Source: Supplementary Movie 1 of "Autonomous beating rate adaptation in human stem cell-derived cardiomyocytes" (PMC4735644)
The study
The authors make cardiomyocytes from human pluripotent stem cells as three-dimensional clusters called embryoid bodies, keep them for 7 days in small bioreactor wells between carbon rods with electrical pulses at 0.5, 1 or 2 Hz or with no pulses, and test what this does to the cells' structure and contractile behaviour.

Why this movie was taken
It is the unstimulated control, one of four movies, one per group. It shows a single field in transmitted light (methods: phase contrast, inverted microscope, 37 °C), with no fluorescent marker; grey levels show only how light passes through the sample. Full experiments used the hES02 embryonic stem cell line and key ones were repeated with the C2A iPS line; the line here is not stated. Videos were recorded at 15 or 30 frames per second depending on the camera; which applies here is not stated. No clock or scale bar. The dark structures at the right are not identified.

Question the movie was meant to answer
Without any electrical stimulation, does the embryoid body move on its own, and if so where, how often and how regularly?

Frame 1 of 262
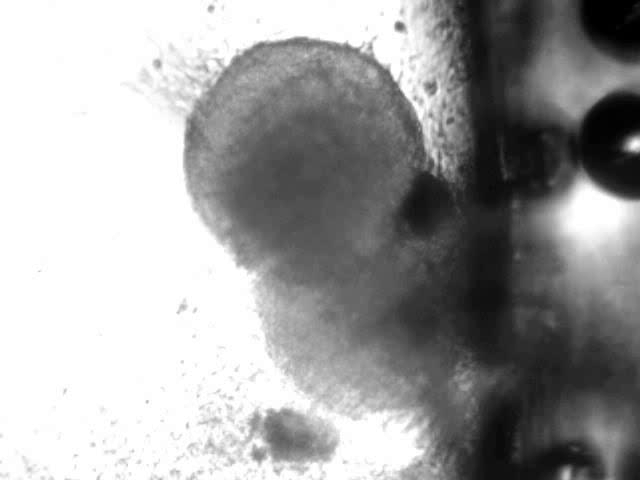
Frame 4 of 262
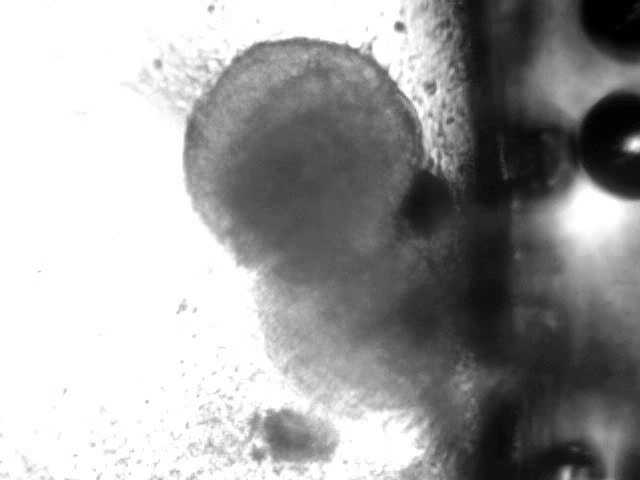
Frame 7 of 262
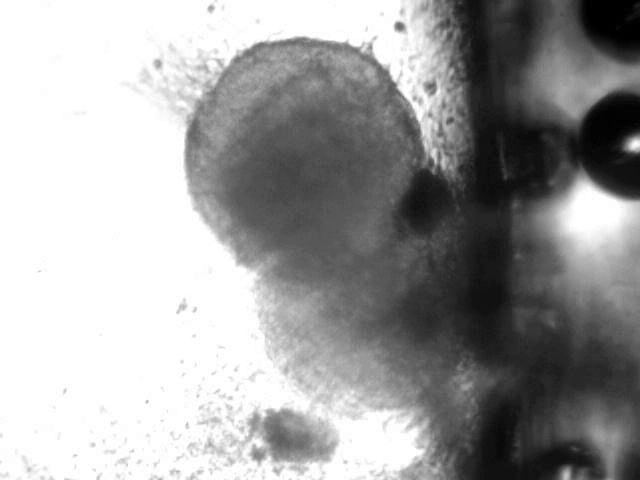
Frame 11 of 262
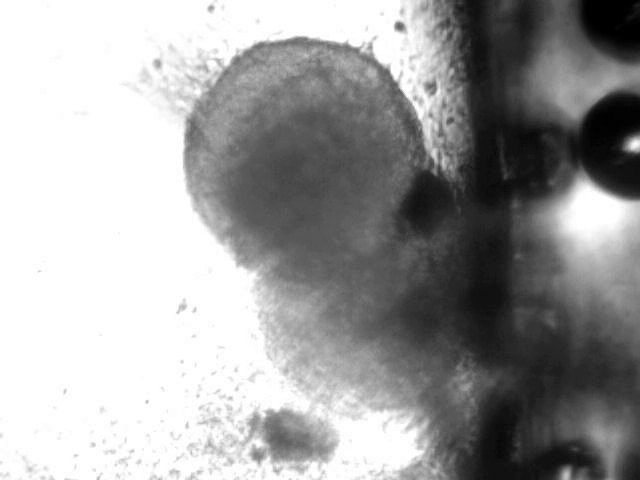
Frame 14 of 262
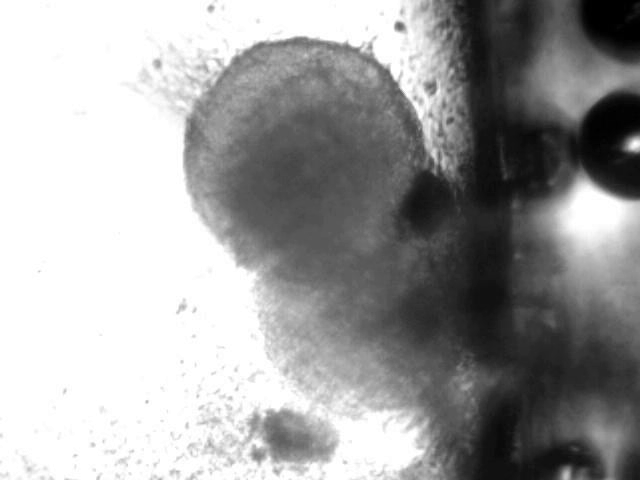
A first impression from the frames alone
One continuous body keeps two rhythms apart, about 13.5 and 31 frames. The lobe twitches every 13 to 14 frames, clearly visible as bright columns in the kymograph, while the adjoining lower mass contracts every 30 to 33. Touching cardiomyocytes normally couple through gap junctions and the faster pacemaker captures the slower tissue. Here capture fails for the whole movie although each part pulls on the other. Possible reasons are a non-muscle or matrix barrier, low connexin, a source-sink mismatch at a narrow neck, or two bodies that fused late. Which applies is not shown.

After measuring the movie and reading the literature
Beating tissue keeps several separate rhythms
In one movie of unpaced human heart tissue, the upper ball and the adjoining lower mass beat at separate, unrelated rates, and a small spot in the lower mass seems to twitch about three times for each large slow beat.

The observation is right. In this one movie the round lobe contracts 20 times, every 13.49 frames with a CV of 0.016, and the lower mass nine times, every 31.0 frames. The two rhythms occupy different tissue, and the wall and bubble do not pulse. The lobe's timing bears no detectable relation to the slow beat, and its interval is unchanged by one (13.46 against 13.51 frames). Each part drags the other. Contraction is what is seen; electrical separation is not tested.

Two rhythms is an undercount. A third source at the bottom edge beats 23 times, every 11.2 frames. Within the lower mass a small spot also twitches between slow beats. The decomposition finds three twitches in 8 of 8 slow cycles. Blind detection in half of the tiles finds all three in 7, 4 or 3 of 8, depending on the half, and never more than three; a stricter trace found all three in only 2. The twitches themselves are real: times found in one half of the tiles explain 22-32% of leftover motion in the other half, against at most 5% for random times. They are locked to the slow beat (p<0.005), loosely, since fixed lags fit poorly (6.5%). The slow beat rises 3.0 +/- 0.7 frames after the third twitch.

It is tempting to say that the fast spot drives the mass and is blocked two times in three. The test for this did not hold. The time of the third twitch predicts cycle length with r=0.87 over seven cycles (p=0.06), but r falls to 0.13 when the one long cycle is left out. The slow beat may equally reset the spot, or the twitches may be partial contractions. I give intermittent block about one chance in three.

For the lobe and lower mass, separate bodies that adhered is the simplest cause, as ten were loaded per well. A non-muscle barrier or weak junctions would look alike.

The paper itself plots 'two independently beating areas within the same field of view' (Fig. 2a), so independent areas are not new. That they touch, the third rhythm, and the three-to-one pattern were not found in the text, figures or supplement looked at. The other three movies show one dominant rhythm each. Fused rat spheroids normally synchronize within hours unless fibroblasts lie between; human cells show block under fast pacing. Voltage imaging of the neck and the fast spot would decide.

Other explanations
1. B leads and resets F. For: B to first F is fairly steady (10.5 +/- 0.95 frames), and direction of control fails without one cycle. Against: third F comes about 3 frames before B half-rise in 8 of 8 cycles of the decomposition, SD 0.70, smaller than the SD of previous B to third F (1.36). 0.35.
2. F is partial or early contraction of the same muscle, with no separate focus or block. Motion cannot separate this. 0.2.
3. F is leakage from A, B or C. Against: held-out tiles 22-32% versus at most 5%; twitches at frames with no A or C beat, such as 52. For: some F coincide with A beats. 0.1.
4. Each lobe action potential enters the lower mass and contraction fails downstream. B shows no fixed timing to A; silent entry cannot be excluded from motion. 0.05.
5. Camera shake, splice or drift: wall and bubble do not pulse, no jump in frame differences. Below 0.02.

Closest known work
PMC4735644 (source, opened): nearest; already plots two independently beating areas in a field. Left as new: the areas are touching here, a third rhythm, and the F-B pattern.
PMC5929561 (opened, passages): fused rat cardiac spheroids synchronize within 7 h; across a fibroblast spheroid conduction failed in 9 of 35. Same: adjoined bodies, block at a barrier. Differs: rat, paced, voltage measured.
PMC6610482 (opened, passages): human iPSC atrial-like cells in narrow-to-wide patterns show intermittent and 2:1 block under fast pacing. Differs: monolayer, paced.
PMC12900431 (opened, passages): human iPSC cardiomyocyte spheroids with imposed stimuli, phase resetting and N:M locking; 3:1 locking inferred for patients' parasystole. Differs: imposed stimulus.
PMC6864514 (opened, passages): TBX18 pacemaker spheroids need reduced coupling to drive neighbours. Differs: rat, driven monolayer.
PMC8633008 (opened, passages): video motion of mouse EBs; no multi-rhythm result in passages read.
Seven-plus searches are not a full literature survey.

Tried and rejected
Camera shake or drift. Effect of B on A or C mean interval: A none (13.46 v 13.51); C 11.08 v 11.28, small and untested. F strictly periodic: 7% explained; F at fixed lags before B: only 6.5%, so the lock is loose by one to two frames, which counts against a rigid 3:1 link. Strict cleaned trace: three twitches in 2 of 8 cycles only. Direction test: lost without one long cycle. Several rhythms in the other three movies: not found. Conversion to Hz: not possible, frame rate unknown.

